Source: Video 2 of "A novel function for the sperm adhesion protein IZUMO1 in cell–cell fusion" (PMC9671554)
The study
The authors express candidate membrane proteins, including the mouse sperm protein IZUMO1 and its egg receptor JUNO, in cultured mammalian cells, and use live imaging and content mixing assays to test what these proteins do to the cells.

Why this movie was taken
It belongs to a live imaging series comparing several proteins with a control expressing cytoplasmic RFP alone. Here baby hamster kidney (BHK) cells were co-transfected with plasmids for cytoplasmic RFP (shown in magenta, marks transfected cells) and for EFF-1, a C. elegans protein used as a reference in the assay. EFF-1 itself is not described as fluorescently tagged. Expression was induced with mifepristone and imaging began 3–4 h later, on a spinning disk confocal with a 10× objective, one image every 6 min for 12 h. Single panel: magenta over what appears to be a greyscale bright-field image. The printed clock (h:min) runs from 00:06 to 12:00. Scale bar 50 µm. The first frame is much darker than the last.

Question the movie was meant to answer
How do BHK cells expressing EFF-1 behave over time, individually and in relation to neighbouring cells?

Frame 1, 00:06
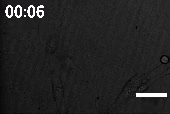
BHK cells are fibroblast-like cells that normally adhere, crawl and divide as separate units with one nucleus each, because repulsion between hydrated lipid bilayers keeps touching plasma membranes from merging. Here some of them have been given EFF-1, a *C. elegans* fusogen that joins epidermal cells into syncytia in the worm. Other work shows that its ectodomain resembles class II viral fusion proteins, and that it acts homotypically: EFF-1 on both apposed membranes is thought to trimerise across the gap and draw the bilayers together. Mifepristone switches on expression, and newly made EFF-1 must pass through the secretory pathway to the surface, while co-expressed RFP fills the cytoplasm. The test is whether transfected neighbours keep their boundaries or merge, pooling cytoplasm and nuclei.

At this point the cells appear to be still separate and spread on the substrate. Elongated, tapering cells lie beside one another near the lower edge, some apparently in contact, and one small round body at the right is probably a poorly attached or dying cell, or one rounded for division. No RFP is detectable, so expression is probably still low, although the dark frame could hide weak signal. EFF-1 itself is untagged, so its level and location cannot be read, and transfected cells cannot yet be identified.

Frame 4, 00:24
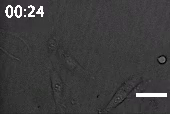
The cells are still behaving as individual fibroblasts, with one of them crawling and no sign that neighbours have merged. The spindle-shaped cell near the lower edge has moved its nucleus roughly 20 µm toward its lower-left end in 18 min, a brisk pace for a fibroblast. The slender cell along its flank carried a long, bright process toward the right edge at 00:12; by 00:18 that process had gone and the slender cell ended bluntly. Probably its adhesions let go and actomyosin contraction pulled the process in. Fusion could also erase a process, but a sharp boundary still divides the slender cell from the spindle-shaped one, so withdrawal fits better. A second, fainter strand from the spindle-shaped cell toward the round body can still just be traced.

The central cells barely move; their nuclei, and the thin cell edges at the left, mostly become easier to see as the image brightens. No cell shows distinct RFP: the faint tint is diffuse and ignores cell outlines, so transfected cells remain unidentified.

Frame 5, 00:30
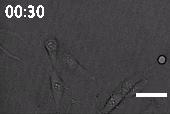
The upper central cell is probably contracting and thickening around its nucleus. In 6 min its flat, barely visible body has become a rounded head with a sharply outlined nucleus and a tapering tail toward the cell below. Actomyosin tension pulling in a weakly attached front or margin would do this. Early mitotic rounding is possible, but the nuclear outline and nucleolus-like bodies are still visible, so the cell has not passed nuclear envelope breakdown. Sharper focus may exaggerate the change, since other cells also gain contrast, though less.

The tail and the cell below may touch, but each keeps its own nucleus and narrows toward the junction, so there is no evidence of fusion. The spindle-shaped cell keeps crawling, its nucleus advancing about 10 µm further toward the lower left. A granular patch behind that nucleus could be organelles, or the nucleus of a second cell overlapping it. RFP is still not distinguishable in any cell.

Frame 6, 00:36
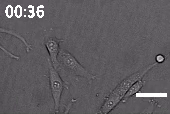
The BHK cells remain separate, adherent fibroblasts, and contact so far has not led to visible merging. In the lower pair, a sharp boundary still divides the large spindle-shaped cell from its slender granular neighbour. The large cell's nucleus advances only about 5 µm further, and the patch behind it now shows several bright spots like nucleoli, without a clear nuclear outline. It may be the nucleus of another cell lying over or under the large one, or a cluster of organelles; the outline alone does not make this one binucleate cell.

A fine process links the rear of this pair to the round body. Growing roughly 30 µm in 6 min would be fast for a fibroblast, so it is probably the faint strand present since 00:12, now in better focus. It is not the brighter process of the slender cell, which has stayed withdrawn since 00:18.

The upper central cell looks flatter, with small spikes at its margin and nucleolus-like bodies still present, which argues against mitotic rounding. Its tail meets or overlaps the cell below, but their nuclei stay apart. RFP remains undetectable, so EFF-1 expression in these cells is still unknown.

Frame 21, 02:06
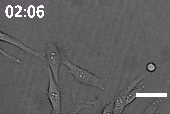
The cells still behave as separate migrating fibroblasts, but migration has created more contacts where EFF-1 could act if both partners carry it. An arm from a cell at the left edge reached the upper central cell by about 01:36 and then thickened. This cell and the one below keep separate nuclei and sharp converging edges. The cell to their right pulled in its upper end, was compact by 01:06, then protruded away from the group while keeping, or re-extending, a thin tail toward it.

The lower pair crawled on, and the round body moved toward it along the line of the tail, probably towed by actomyosin-driven rear retraction. A curved boundary now separates the departing nucleus from the granular region behind it, which keeps its own nucleus-like cluster, so these were most likely two overlapping cells rather than one binucleate cell. An emerging boundary argues against fusion there. RFP remains undetectable, so contact without merging does not yet test EFF-1.

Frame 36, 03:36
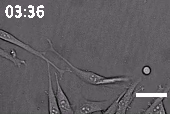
The BHK cells are still making and breaking contacts as separate migrating fibroblasts, so touching has not committed them to merging. The right-hand central cell extended a broad lamella that reached the lower pair by about 02:54 and still abuts it at 03:30. Contact for over half an hour leaves the outlines and nuclei separate, so no fusion is seen there. Whether it has ended by 03:36 is unclear, because a bright fibre that drifted in from the lower edge now lies across this cell and hides part of its front.

The upper central cell left the arm of the left-edge cell: it pulled in its upper end and slid down beside the lower cell, its nucleus covering roughly 70 µm in the last hour. The two keep distinct edges and nuclei, and the left cell's arm has grown into the vacated space, ending in a branched tip.

The cell that slid down carries a first, barely detectable trace of RFP from about 03:30, confined to its body. It is probably transfected and beginning to express. The other cells remain at background, so they may be untransfected or simply later, and their contacts do not yet test EFF-1.

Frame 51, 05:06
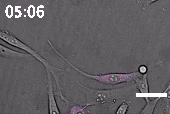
Two of the BHK cells now show themselves as transfected: after the first trace in the cell that slid down, RFP becomes detectable around 03:48 in the right-hand central cell, and it strengthens in both. The signal builds gradually over an hour in cells well apart, as expected from protein synthesis and RFP maturation rather than a sudden gift of cytoplasm through fusion. EFF-1 is probably accumulating too, but is not seen.

The right-hand cell's broad front stays spread while its lower neighbour pulls back, so their long contact has ended with both cells intact. The cell keeps one nucleus. By 05:06 its front touches or overlaps an unlabelled cell that arrived from below, yet RFP stops at that border. If the newcomer lacks EFF-1, this fits a fusogen needed on both membranes. The other RFP-positive cell pulls in its upper process and rounds by 04:18, then partly respreads, probably a transient contraction.

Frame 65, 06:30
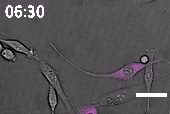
The labelled cells are still loading with RFP, and probably EFF-1, but remain about 90 µm apart nucleus to nucleus, so two expressing membranes have not yet been seen to meet. RFP strengthens in both, and the right-hand one keeps a single nucleus. Its front lies against or over the unlabelled spindle cell beside it, and a short process linking it to the granular unlabelled cell below at 06:00 is gone by 06:06. No clear RFP fills either partner, as expected if fusogen on one membrane is insufficient.

Near the lower edge, an unlabelled cell divides. It pulls down its long upper process and thickens by 05:48, shows a pale band, probably its metaphase plate, from 05:54 to 06:06, and is cleaved by 06:12. One daughter elongates in view, with a thin beaded thread at its rear that is probably the cytokinetic bridge. The culture is therefore still cycling.

At the left, the unlabelled long-armed cell completes a migration step, its nucleus advancing about 70 µm in the last 30 min, probably after its rear let go. A spindle cell emerges behind it, joined by a frilled, narrow neck; this looks like overlapping cells separating, rather than division or fusion. Its flat neighbour contracts into a round body, which could be detachment or mitotic entry.

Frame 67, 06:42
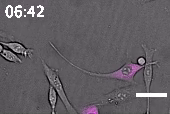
The long-armed cell and the spindle cell behind it come apart cleanly, which supports my reading that they were separate cells in contact. The narrow neck between them has parted by 06:36. The long-armed cell's rear draws into a tapered tail while its nucleus moves a further 10 µm or so forward, as expected if rear adhesions let go and actomyosin pulls the cell body along. The spindle cell keeps a ruffled, fingered end facing the gap, probably actin-driven protrusion mixed with recoiling membrane. The contracted cell beside it elongates again by 06:42 with its dark granule still inside, so mitotic entry or detachment now looks unlikely.

The new unlabelled daughter near the lower edge still trails its beaded thread, so its bridge is probably uncut half an hour after cleavage. The right-hand RFP-positive cell narrows its front, sends a thin process across the unlabelled spindle cell and pushes a lower corner toward the granular one. RFP does not spread clearly beyond its borders, and it keeps one nucleus. The two labelled cells remain apart, so contact between two probable EFF-1 expressers is still untested.

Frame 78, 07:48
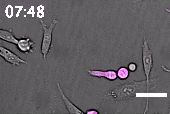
The right-hand RFP-positive cell is dividing, so one labelled cell becomes two without any fusion. It stays spread with a clear nucleus until 07:06, then contracts and loses the nuclear outline by 07:12, as expected when adhesions are released, cortical tension rises and the nuclear envelope breaks down. A pale band across it at 07:30-07:36 is probably the metaphase plate, and by 07:42 it is cleaved into two RFP-positive bodies. By 07:48 one is round and the other drawn out where the long rear process has shortened and filled with RFP. The abrupt brightening mostly reflects a thicker cell rather than a burst of expression.

The sisters are probably the first two EFF-1 expressers seen touching, though a cytokinetic bridge may still join them, so later remerging could mean fusion or failed cytokinesis. The unlabelled daughter from the 06:12 division offers a comparison: its beaded thread parts between 07:06 and 07:12 as it crawls up past the long-armed cell, probably abscission about 1 h after cleavage.

The lower labelled cell has also rounded, perhaps for mitosis, but mostly out of view; RFP does not enter the unlabelled long-armed cell beside it. The edge of a third labelled cell appears at the right margin from about 07:00, touching none of these. At the left, an unlabelled cell rounds and blebs, for reasons still unclear.

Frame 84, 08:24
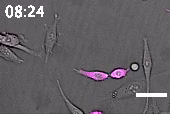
The labelled sisters are leaving mitosis and becoming two spread, mononucleate fibroblasts, not remerging. The left sister shows a nucleus from about 07:54 and the right one by about 08:12, as expected when nuclear envelopes re-form, cortical tension falls and adhesions return. The left sister crawls away, taking the nuclei from roughly 18 to 33 µm apart, while a narrow neck with little or no RFP remains between them. This is probably the cytokinetic bridge, compacted around a midbody; whether it has been cut cannot be resolved. The sisters therefore touch only at their tips, and show no sign that EFF-1 has reopened the division plane. The right sister's short process nears the round body, but RFP does not enter it.

At the left, the blebbing cell flattens again without dividing, so dying now looks unlikely. A very faint RFP tint is traceable in it from about 07:48 and clearest at 08:24, while its neighbours stay at background; this may be weak late expression, so calling it unlabelled may have been wrong. The neighbour's process slides past with its edge intact.

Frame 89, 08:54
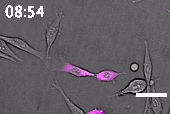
The labelled sisters are re-establishing migration as two mononucleate cells, again with no sign that EFF-1 rejoins them. The left sister thins its rear, broadens its front into a spiked lamella and carries its nucleus roughly 37 µm away. The right follows by about 20 µm, withdrawing from the round body and trailing a fine process, so it may be crawling or partly towed by a remaining bridge. Their nuclei are now about 50 µm apart. The neck seems RFP-tinted around 08:42, but an RFP-poor gap soon returns, so brief close apposition or poor resolution fits better than fusion. Whether abscission is complete remains unresolved.

Beside the unlabelled spindle cell, the granular cell stays flat until 08:42, then thickens into a teardrop by 08:48, and its arm across that cell shrinks to a knob. Sudden adhesion loss and actomyosin contraction is likely; mitotic entry is possible.

At the left, the blebbing cell's faint RFP tint weakens as the cell flattens after 08:24 and is gone by 08:54, when the cell can no longer be followed. Thinning or leaving view would hide so weak a signal, so low expression remains possible.

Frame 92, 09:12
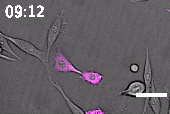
The labelled sisters are moving as a linked pair, still with one nucleus each, so EFF-1 has not visibly rejoined them. Both nuclei travel about 25 µm while their spacing stays near 50-55 µm. The right sister's thin rear process lasts until 09:06 and has collapsed into a bright, blunt rear by 09:12, as expected when the last rear adhesion lets go and actomyosin pulls the tail in. It may be crawling, towed, or both. The RFP-poor gap shrinks until the left sister's tail abuts the right one, but the connection remains narrow; whether it is closed apposition or an uncut bridge is unresolved.

The left sister fans out and its RFP dims, probably because its cytoplasm is thinner. Its front turns upward beside a process the unlabelled left cell has extended to the long-armed cell, perhaps contact guidance or repulsion; RFP enters none of them.

The granular cell rounds further and loses its knob. A pale bar, clearest at 09:06-09:12, now crosses it in place of the nucleus. This is probably a metaphase plate, so the earlier contraction was likely mitotic rounding.

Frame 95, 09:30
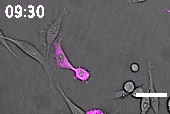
The labelled sisters are drawing back together, and cytoplasmic continuity between them is now harder to exclude. Their nuclear spacing falls from about 53 to 42 µm as the right sister, now compact and ringed by short spikes, probably retraction fibres, moves about 18 µm toward the left one. Their neck shortens and looks RFP-filled along its length. Contraction of a remaining bridge, close apposition or early EFF-1 fusion could each explain this. Both nuclei stay in their own cell bodies, so a shared cytoplasm is not shown.

The left sister's front reaches the unlabelled spindle cell ahead, the surviving daughter in view of the 06:12 division. RFP stops there, again as expected if fusogen is needed on both membranes.

The granular cell is cleaved into two rounded bodies by 09:18, within 6 min of its pale bar, leaving a flat patch of attached margin; this is almost certainly division of an unlabelled cell. The adjacent spindle cell pulls in its upper end, carrying its nucleus roughly 45 µm away and exposing its neighbour's process.

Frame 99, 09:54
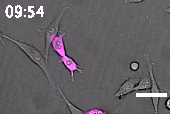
The labelled sisters keep migrating in tandem as two mononucleate cells, and the case for EFF-1 rejoining them is not getting stronger. Both nuclei advance roughly 20-25 µm and their spacing shrinks from about 41 to 34 µm, yet a sharp constriction persists. A dark boundary even crosses it at 09:42, so the RFP-filled neck at 09:30 was probably close apposition or a narrow remaining bridge. The left sister brightens as it shortens, which thickening can explain, although dye sharing through a bridge is not excluded. The right one trails fine processes, probably retraction fibres.

The left sister's front now laps onto the unlabelled spindle cell, giving a faint RFP fringe there; that cell's edge persists and its nuclear region stays unlabelled, so overlap is likelier than fusion.

The two granular daughters respread by 09:54 into flat cells separated by a small gap, as expected after mitosis. The neighbouring spindle cell that had pulled in its upper end rounds further and withdraws from view.

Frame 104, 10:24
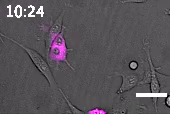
The labelled sisters have become one cell with two nuclei, the first syncytium-like product here, which overturns my view that the case for rejoining was not strengthening. A sharp constriction persists until 10:06, then opens within 6 min into a broad RFP-filled neck. By 10:24 the waist is gone and the nuclei lie about 17 µm apart, down from 34 µm, inside one outline. EFF-1 acting from both membranes probably made a pore that membrane tension and the cytoskeleton widened. However, reopening of an uncut cytokinetic bridge would look similar, and dye transfer cannot decide because both sisters already carried RFP.

The shared cell's thin front now seems to emerge beyond the unlabelled spindle cell. That cell's edge persists and its perinuclear cytoplasm stays nearly RFP-free, so overlap remains likelier than fusion.

The unlabelled granular pair, probably also sisters, instead thin their contact and draw apart, showing that rejoining is not the rule after division here.

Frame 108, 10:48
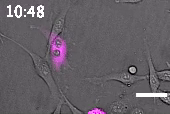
The two former sisters now behave as one cell, so the 10:24 merger was not a brief overlap. Their nuclei stay about 16-17 µm apart inside a single outline, no boundary returns between them, and the cell moves as a unit. Its thin front beyond the unlabelled spindle cell narrows by 10:36, but persists and lengthens by about 10 µm into a fine process. The opposite end meanwhile pushes out about 15 µm, mostly after 10:36, as its trailing process fades. The cell is thus becoming bipolar, probably as one shared actin cytoskeleton reorganises around the obstacle. Persistence does not settle whether EFF-1 fusion or a reopened cytokinetic bridge joined them.

The spindle cell's nucleus shifts about 8 µm away, its edge persists and its perinuclear cytoplasm stays RFP-free, again favouring overlap. Its lower tail meets the flank of the unlabelled left cell, which has crawled in beside the pair.

One of the probable granular sisters becomes bipolar, and its right process reaches the neighbouring spindle-shaped cell by 10:48. Both keep their own nuclei and outlines; without RFP, this contact does not test EFF-1.

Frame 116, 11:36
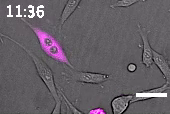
The binucleate cell is now migrating as one bipolar fibroblast, so its two nuclei share a stable cytoplasm and, apparently, one cytoskeleton. Its nuclei stay about 16 µm apart and turn together as the cell lengthens into a spindle with a thin process at each end. Its total RFP signal rises by about a fifth from 11:06 to 11:36 while its area hardly changes, so continuing synthesis explains the brightening better than thickening alone. This persistence still cannot tell EFF-1 fusion from a reopened cytokinetic bridge.

The unlabelled spindle cell slides off cleanly by 11:06, and its nucleus ends up roughly 40 µm away with no RFP inside. The clean separation confirms that the two cells overlapped rather than fused.

The bipolar granular cell leaves its right-hand neighbour; its rear collapses into a blunt end by 11:12, and its nucleus moves about 60 µm, probably through adhesion release and actomyosin contraction. Its front now meets or nearly meets the binucleate cell's tip, yet RFP does not enter, consistent with fusogen being needed on both membranes.

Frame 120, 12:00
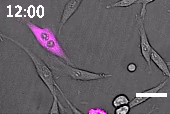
The binucleate cell ends the recording as one stable migrating unit: both nuclei move about 10 µm together, 15-16 µm apart, with no membrane returning between them. RFP keeps accumulating in it. A low RFP-positive bulge appears on its upper flank at 12:00, probably new actin-driven spreading. The merger has now lasted over 90 min. EFF-1 fusion is the likelier cause given what EFF-1 does elsewhere and the repeated RFP-poor gaps between the sisters, but a thin cytokinetic bridge that reopened is not excluded; fusion of unrelated labelled cells was not seen here.

The unlabelled granular cell carries its nucleus about 17 µm forward, slides its thin front along the binucleate cell's lower flank and draws its rear into a tail. RFP stays out despite this longer contact, again fitting a need for fusogen on both membranes.

Near the lower edge, an unlabelled teardrop cell rounds by 11:48 with a pale band, probably its metaphase plate, and is cleaved into two by 12:00. The right-hand unlabelled pair lengthens side by side, keeping separate nuclei and edges.

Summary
BHK fibroblasts normally touch, slide over each other and separate because their membranes resist merging. EFF-1 is thought, from other work, to overcome this barrier only when both membranes carry it (PMC8784728). Cells crawled, met and parted without RFP until a first trace appeared in one cell at about 03:30 and in a second at 03:48. RFP then built up gradually in these two well-separated cells, which probably also made EFF-1. One lost its nuclear outline by 07:12 and was cleaved by 07:42 into two RFP-positive, mononucleate sisters. They respread and crawled apart, their nuclei about 55 µm apart by 09:12, but kept or regained a narrow connection. From 09:30 they drew together, and between 10:06 and 10:24 the constriction opened, leaving two nuclei in one cytoplasm. That cell became bipolar and migrated as a unit until 12:00, still gaining RFP. Unlabelled cells overlapped or touched labelled ones without clearly gaining RFP. Unlabelled cells also divided, at about 06:12, 09:18 and 12:00; the first two pairs came apart.

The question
This movie answers the question partly. Individually, EFF-1-transfected BHK cells crawl, round, divide and respread. In relation to a neighbour, two RFP-positive sisters become one stable binucleate cell: they are separate bodies with a tight waist at 09:54, merge at 10:06-10:24, and remain joined through 12:00. EFF-1-driven fusion is the likeliest reading given its known activity, but reopening of an uncut cytokinetic bridge could look the same, and both sisters already held RFP, so no content transfer is shown. In other fibroblasts, regression of an uncut furrow does make binucleate cells (PMC6702736). EFF-1 itself is unseen. One event cannot establish causation or frequency without the RFP-only control. The second labelled cell stayed rounded at the lower edge, mostly out of view, a third only showed its edge at the right margin, and unrelated labelled cells never visibly met.

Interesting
First, the merging cells were sisters, about 2.5 h after their furrow formed. Division may supply adjacent membranes with matched fusogen, or EFF-1 may impair abscission. An unlabelled daughter's thread parted about 1 h after cleavage, so the labelled pair stayed close unusually long, or met again; one comparison cannot decide. In the study's IZUMO1 movie, two sisters also merge, hours after dividing and after a visible gap, which shows the pattern is not confined to this pair. Confidence in the sister origin is high, in either mechanism low. A midbody or ESCRT-III marker, photobleaching one sister before merger, and fusion-dead EFF-1 would separate these.

Second, the narrow neck persisted until 10:06, then widened within about 6 min. The slow step could be first opening, since a dark boundary still crossed the neck at 09:42, or expansion of an earlier small pore held back by tension or cortical actin. Confidence is moderate for the timing and low for the cause. Faster imaging with membrane and actin markers, plus mild actomyosin inhibition, would test it.

Third, the two nuclei stayed about 16 µm apart and turned together while the cell became bipolar, suggesting a shared microtubule or actin system that holds them. Confidence is high for the pairing, low for the mechanism. Tracking centrosomes and disrupting microtubules or LINC complexes would test it.

